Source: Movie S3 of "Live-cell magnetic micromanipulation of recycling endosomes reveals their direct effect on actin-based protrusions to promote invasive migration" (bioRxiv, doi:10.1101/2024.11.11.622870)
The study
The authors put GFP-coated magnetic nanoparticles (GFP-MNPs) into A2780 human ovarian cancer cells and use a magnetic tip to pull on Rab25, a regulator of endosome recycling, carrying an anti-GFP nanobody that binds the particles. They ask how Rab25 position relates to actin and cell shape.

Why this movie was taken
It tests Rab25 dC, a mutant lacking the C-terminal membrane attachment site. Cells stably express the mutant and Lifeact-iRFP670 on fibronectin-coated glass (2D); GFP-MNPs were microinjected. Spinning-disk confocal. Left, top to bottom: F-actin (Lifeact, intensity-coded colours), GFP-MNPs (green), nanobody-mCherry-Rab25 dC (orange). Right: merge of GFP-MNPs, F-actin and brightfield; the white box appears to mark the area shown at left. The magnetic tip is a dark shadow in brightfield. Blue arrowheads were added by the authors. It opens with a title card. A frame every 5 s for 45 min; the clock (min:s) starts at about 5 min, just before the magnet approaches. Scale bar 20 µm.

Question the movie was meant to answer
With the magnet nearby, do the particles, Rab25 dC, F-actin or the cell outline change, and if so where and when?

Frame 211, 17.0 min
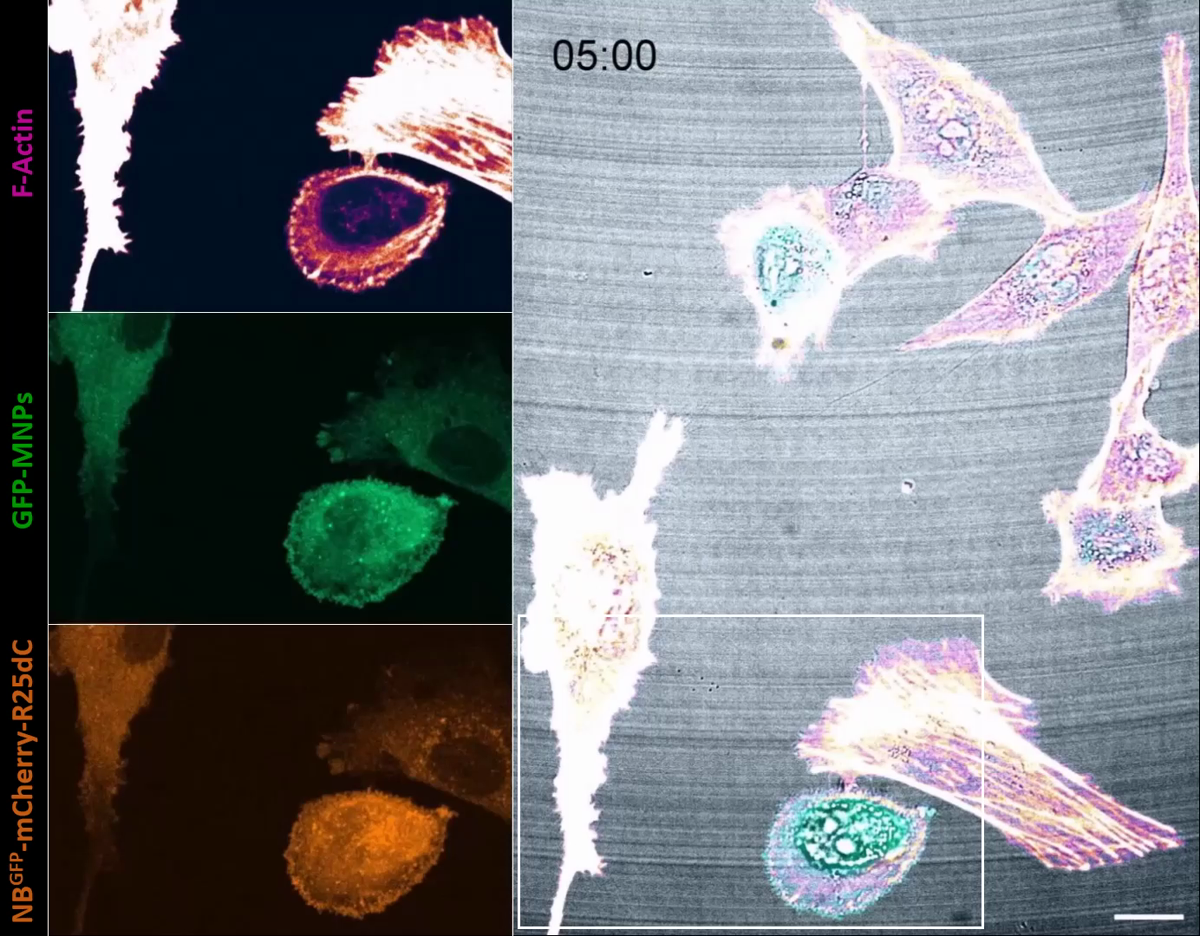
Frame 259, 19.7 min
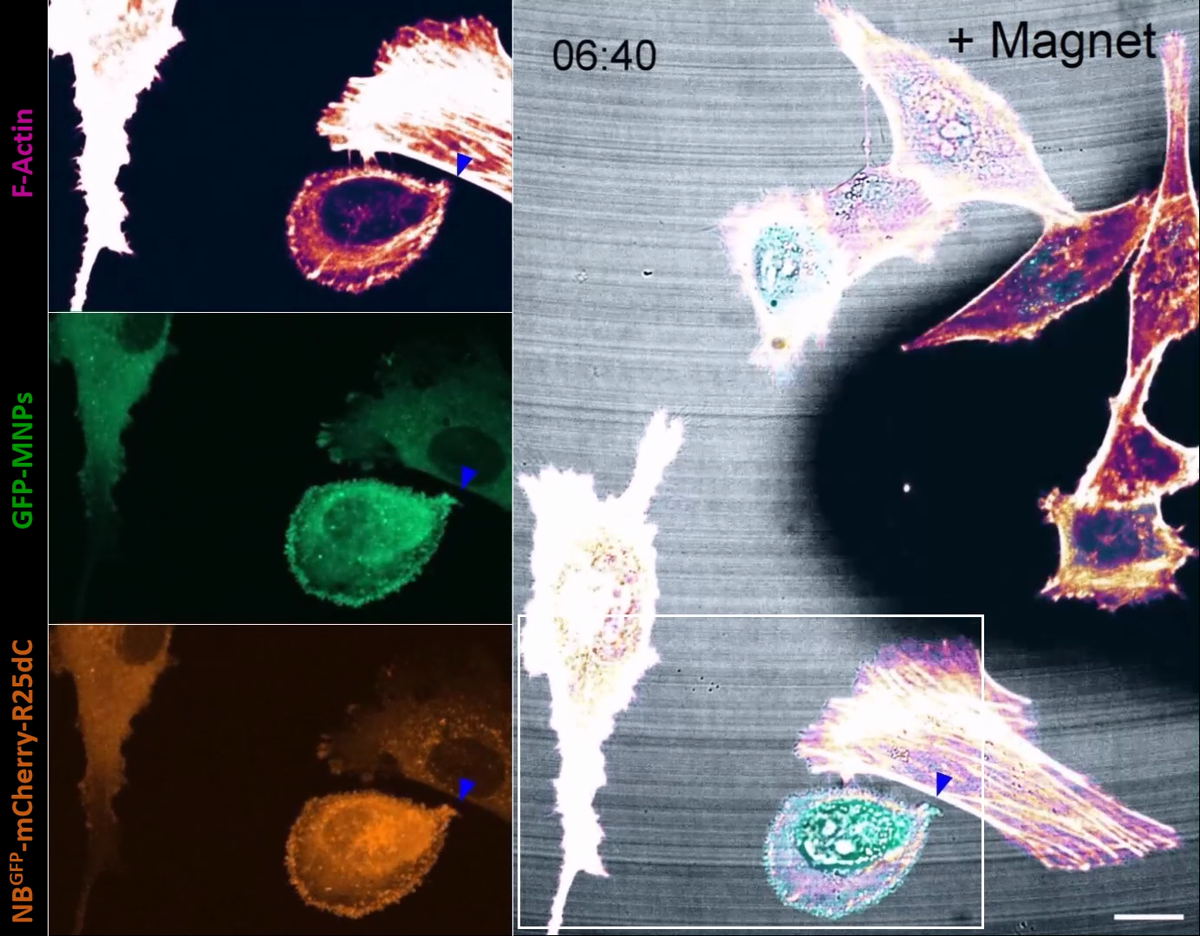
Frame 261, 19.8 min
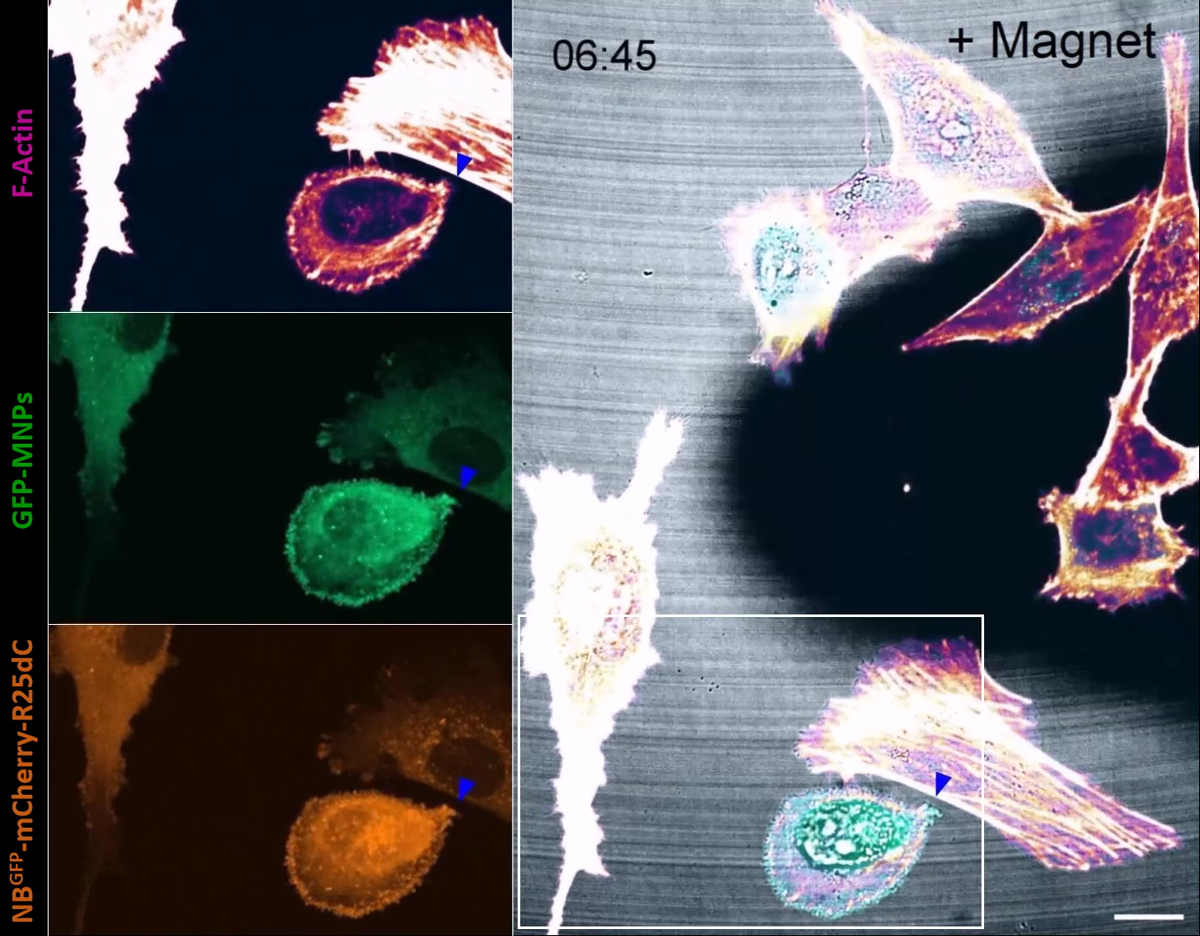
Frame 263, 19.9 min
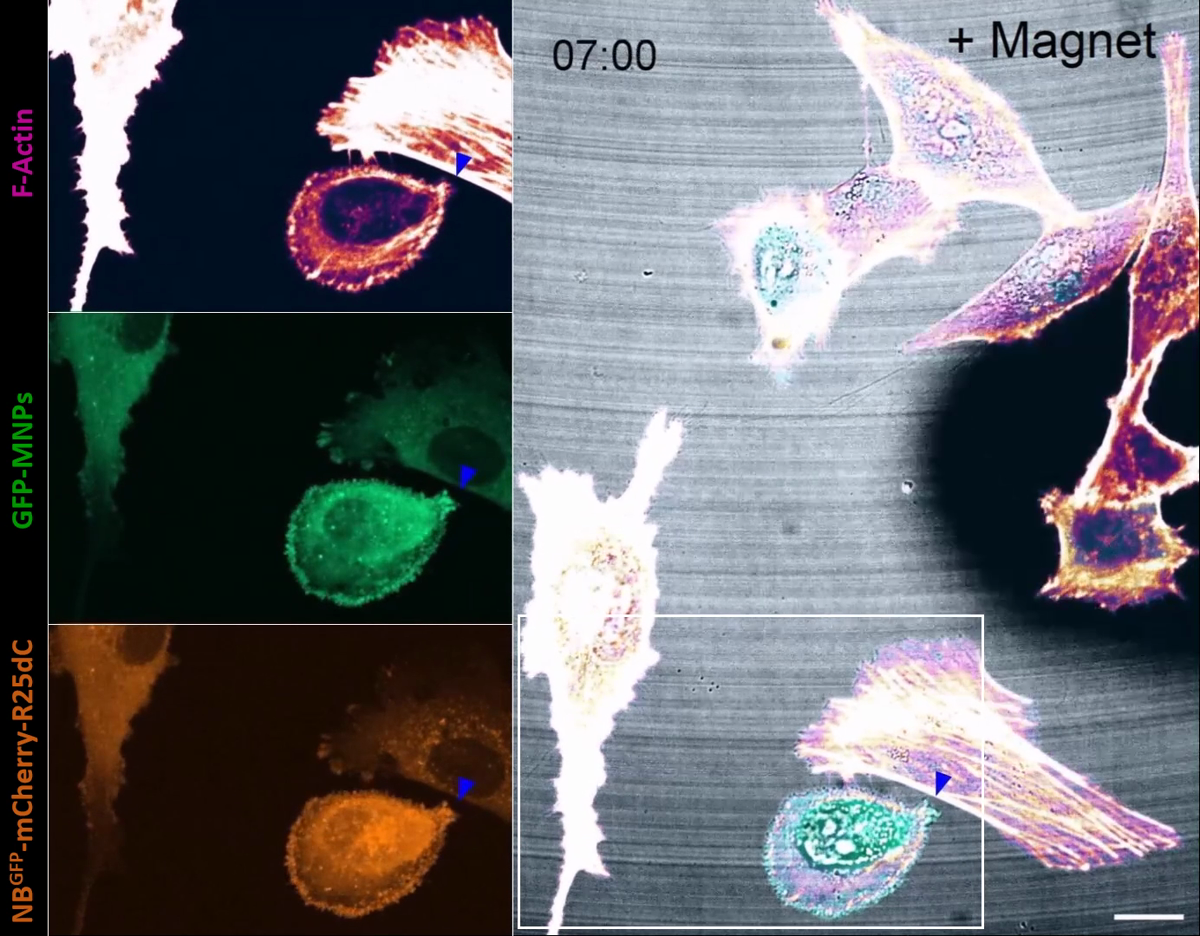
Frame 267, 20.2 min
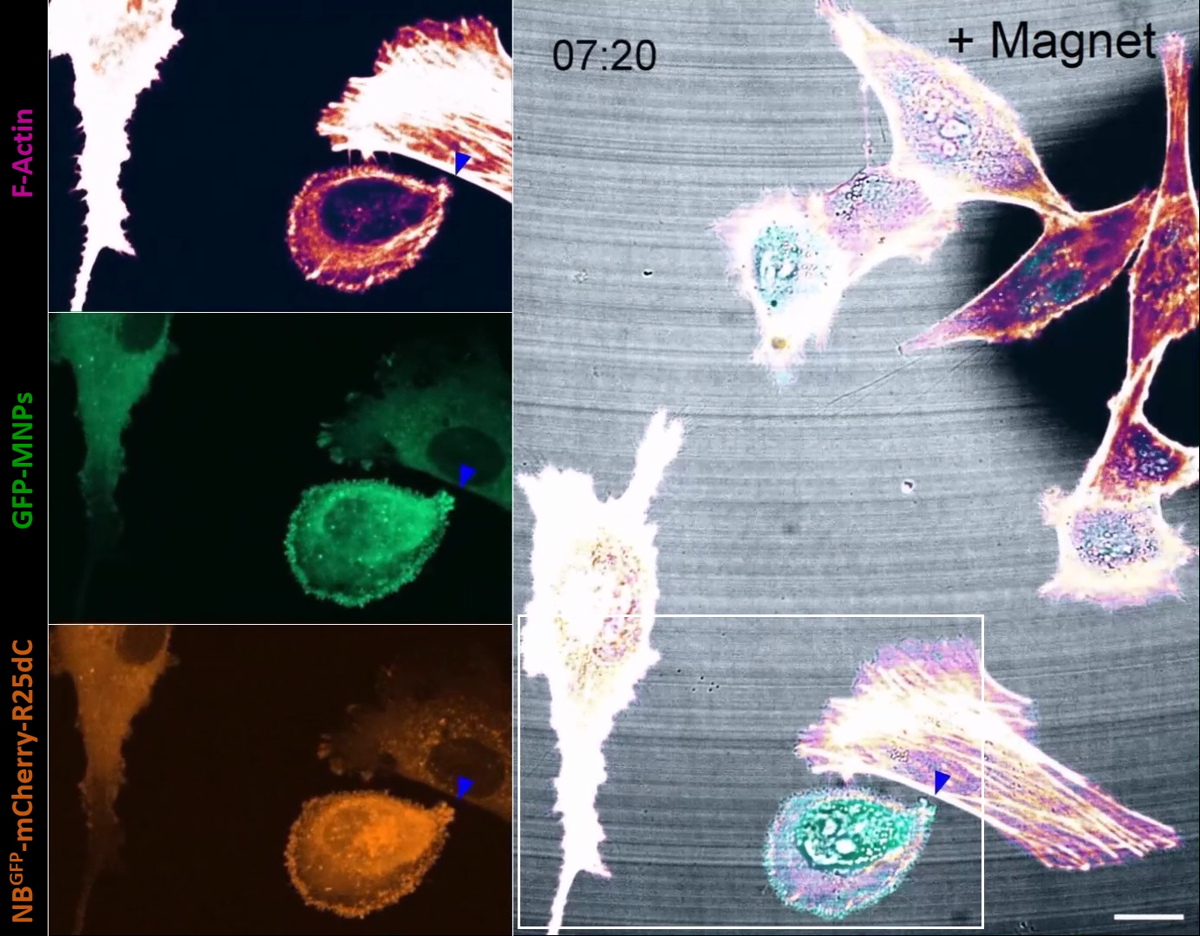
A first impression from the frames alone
A compact juxtanuclear pool of membrane-free Rab25 does not follow the particles. Seen: Rab25 dC is relatively brighter near the nucleus at 05:00. From 34:05 it resolves as a compact patch with no matching particle peak, and it stays in place through the tip moves of 36:20-38:25 and to the end. Established: Rab11-family compartments are often pericentrosomal, and loss of the prenylated C-terminus should make the protein mainly cytosolic. Inference: the mutant may be held indirectly by effectors, pair with an endogenous partner, or form aggregates or lysosomal mCherry remnants. Any of these means that dC is not simply free or particle-bound, which affects its use as a membrane-free control.

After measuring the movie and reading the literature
Tailless Rab25 keeps a spot by one nucleus
In one of the three mutant cells seen in the close-up, the only one clearly pulled by the magnet, part of the Rab25 mutant meant to float freely sits in a 6-7 µm clump beside the nucleus that holds few magnetic particles and does not travel to the particle-rich edge; what the clump is made of was not tested.

Not tested, and needed for any claim about cause: lysosome and recycling-endosome markers, photobleaching, and nanobody-mCherry alone. What follows is one cell.

Rab25 dC lacks its membrane anchor and serves as the membrane-free form. In the boxed, magnet-pulled cell much of it forms a gradient with the particles, but a fraction stays beside the nucleus. From 34:05 a granular cluster some 6-7 µm across is 1.35 to 1.59 times brighter than its surroundings in mCherry and only 1.05 to 1.14 times in the particle channel. It holds position within about 1.6 µm through the tip moves, shifts by a similar amount at a brightness step at frame 777, and never joins the particle-rich front. It is seen in 1 of 3 dC cells in the close-up; the other two have fine or scattered puncta, and the 3D dC cell of fig. S7C has no patch.

The first reading needs three corrections. The patch does not clearly arise at 34:05: all measured cells dim at that frame, and just before it the patch area was largely saturated, with a blob already visible. Nor was it shown at 05:00: contrast at the later position is then 0.94 to 0.96, with only a broad enrichment of 1.10 to 1.20 nearby. And a small particle excess exists. Fig. 2E, captioned as projections, also goes from diffuse to compact, so real consolidation is possible but cannot be separated from focus and gain changes.

What is it? Thickness would raise both colours. Wild-type Rab25 in Movie S2 shares fine texture with particles (correlation 0.65 to 0.94 in two cells, against at most 0.37 here), which favours a pool that particles reach poorly, such as lysosomal mCherry or aggregate. Yet one of those two wild-type cells also has bright Rab25 spots with weak particle signal (mCherry 1.81-3.21, GFP 1.24-1.71), so the argument is not decisive. Perinuclear puncta in DN/dC support debris; dC's residual 12% FMNL1 labelling leaves effector retention open. I give about 40% to remnants or aggregate and 35% to effector retention.

The paper calls dC diffuse and names one magnet-resistant fraction, on stress fibres; the published version says the same. Fig. 2E displays this patch without comment. What remains new is a note that, in this cell, dC is not wholly free. Whether that touches the protrusion result was not tested.

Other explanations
1) Indirect retention on the Rab11/Rab25 recycling compartment (effectors or pairing), about 35%. FOR: juxtanuclear like wild type (Fig. 2A); dC keeps about 12% of wild-type FMNL1 biotinylation, DN/dC none (Fig. 4C); small GFP excess; particle-poor Rab25 structures exist in one wild-type cell. AGAINST: perinuclear puncta in DN/dC; dC gives no perinuclear FMNL1 hotspot (Fig. 4F); lower particle share than either S2 cell. Untested: effector-binding mutant, Rab11 marker.
2) Compaction triggered by injection or magnet, about 15%. FOR: Fig. 2E, captioned as projections, is diffuse at 0 min and compact at 32 min; contrast at the late position is 0.94 at 211 and 1.35 to 1.55 between 589 and about 700. AGAINST: saturation and focus/gain steps in between; n = 1; no unpulled injected cell followed.
3) Thickness, focus or bleed-through alone, about 10%. FOR: plane and gain visibly change. AGAINST: GFP and Lifeact show no structure of that shape; thickness should raise GFP equally.

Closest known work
Nearest opened: PMC12227070 (passages), the published version of this study: same construct, reports dC as diffuse with a magnet-resistant stress-fibre fraction. Left as new: a second, juxtanuclear fraction in one cell, visible in their figure but not described in the passages found. It cites Schlierf et al. 2000 (Rab11b mutants), not opened. PMC3931630 (opened, passages): mCherry released from lysosomal fusions and fluorescent at lysosomes; same tag, different protein. PMC10323252 (opened, passages): Rab11FIP5 biotinylated by Rab11a and Rab25; the passages do not test dC. PMC7397465 (abstract only): FIPs bind Rab switch regions, which dC retains.

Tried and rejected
Sudden assembly at 34:05: rejected, all measured cells dim at that frame and earlier frames are saturated. Patch present and compact from 05:00: not supported, contrast 0.94-0.96 at the late position. Automatic peak tracking before 589: abandoned, positions jump under saturation. Thickness alone: not supported. F-actin hotspot: only faint scattered puncta by eye; actin ratio 1.05-1.7 comes from a very dark region and changes with focus, no claim. R/G maps: the nucleus is also high because particles are excluded, so R/G is not specific. Clean S2 contrast: weakened, one of the two wild-type cells also has particle-poor Rab25 spots.

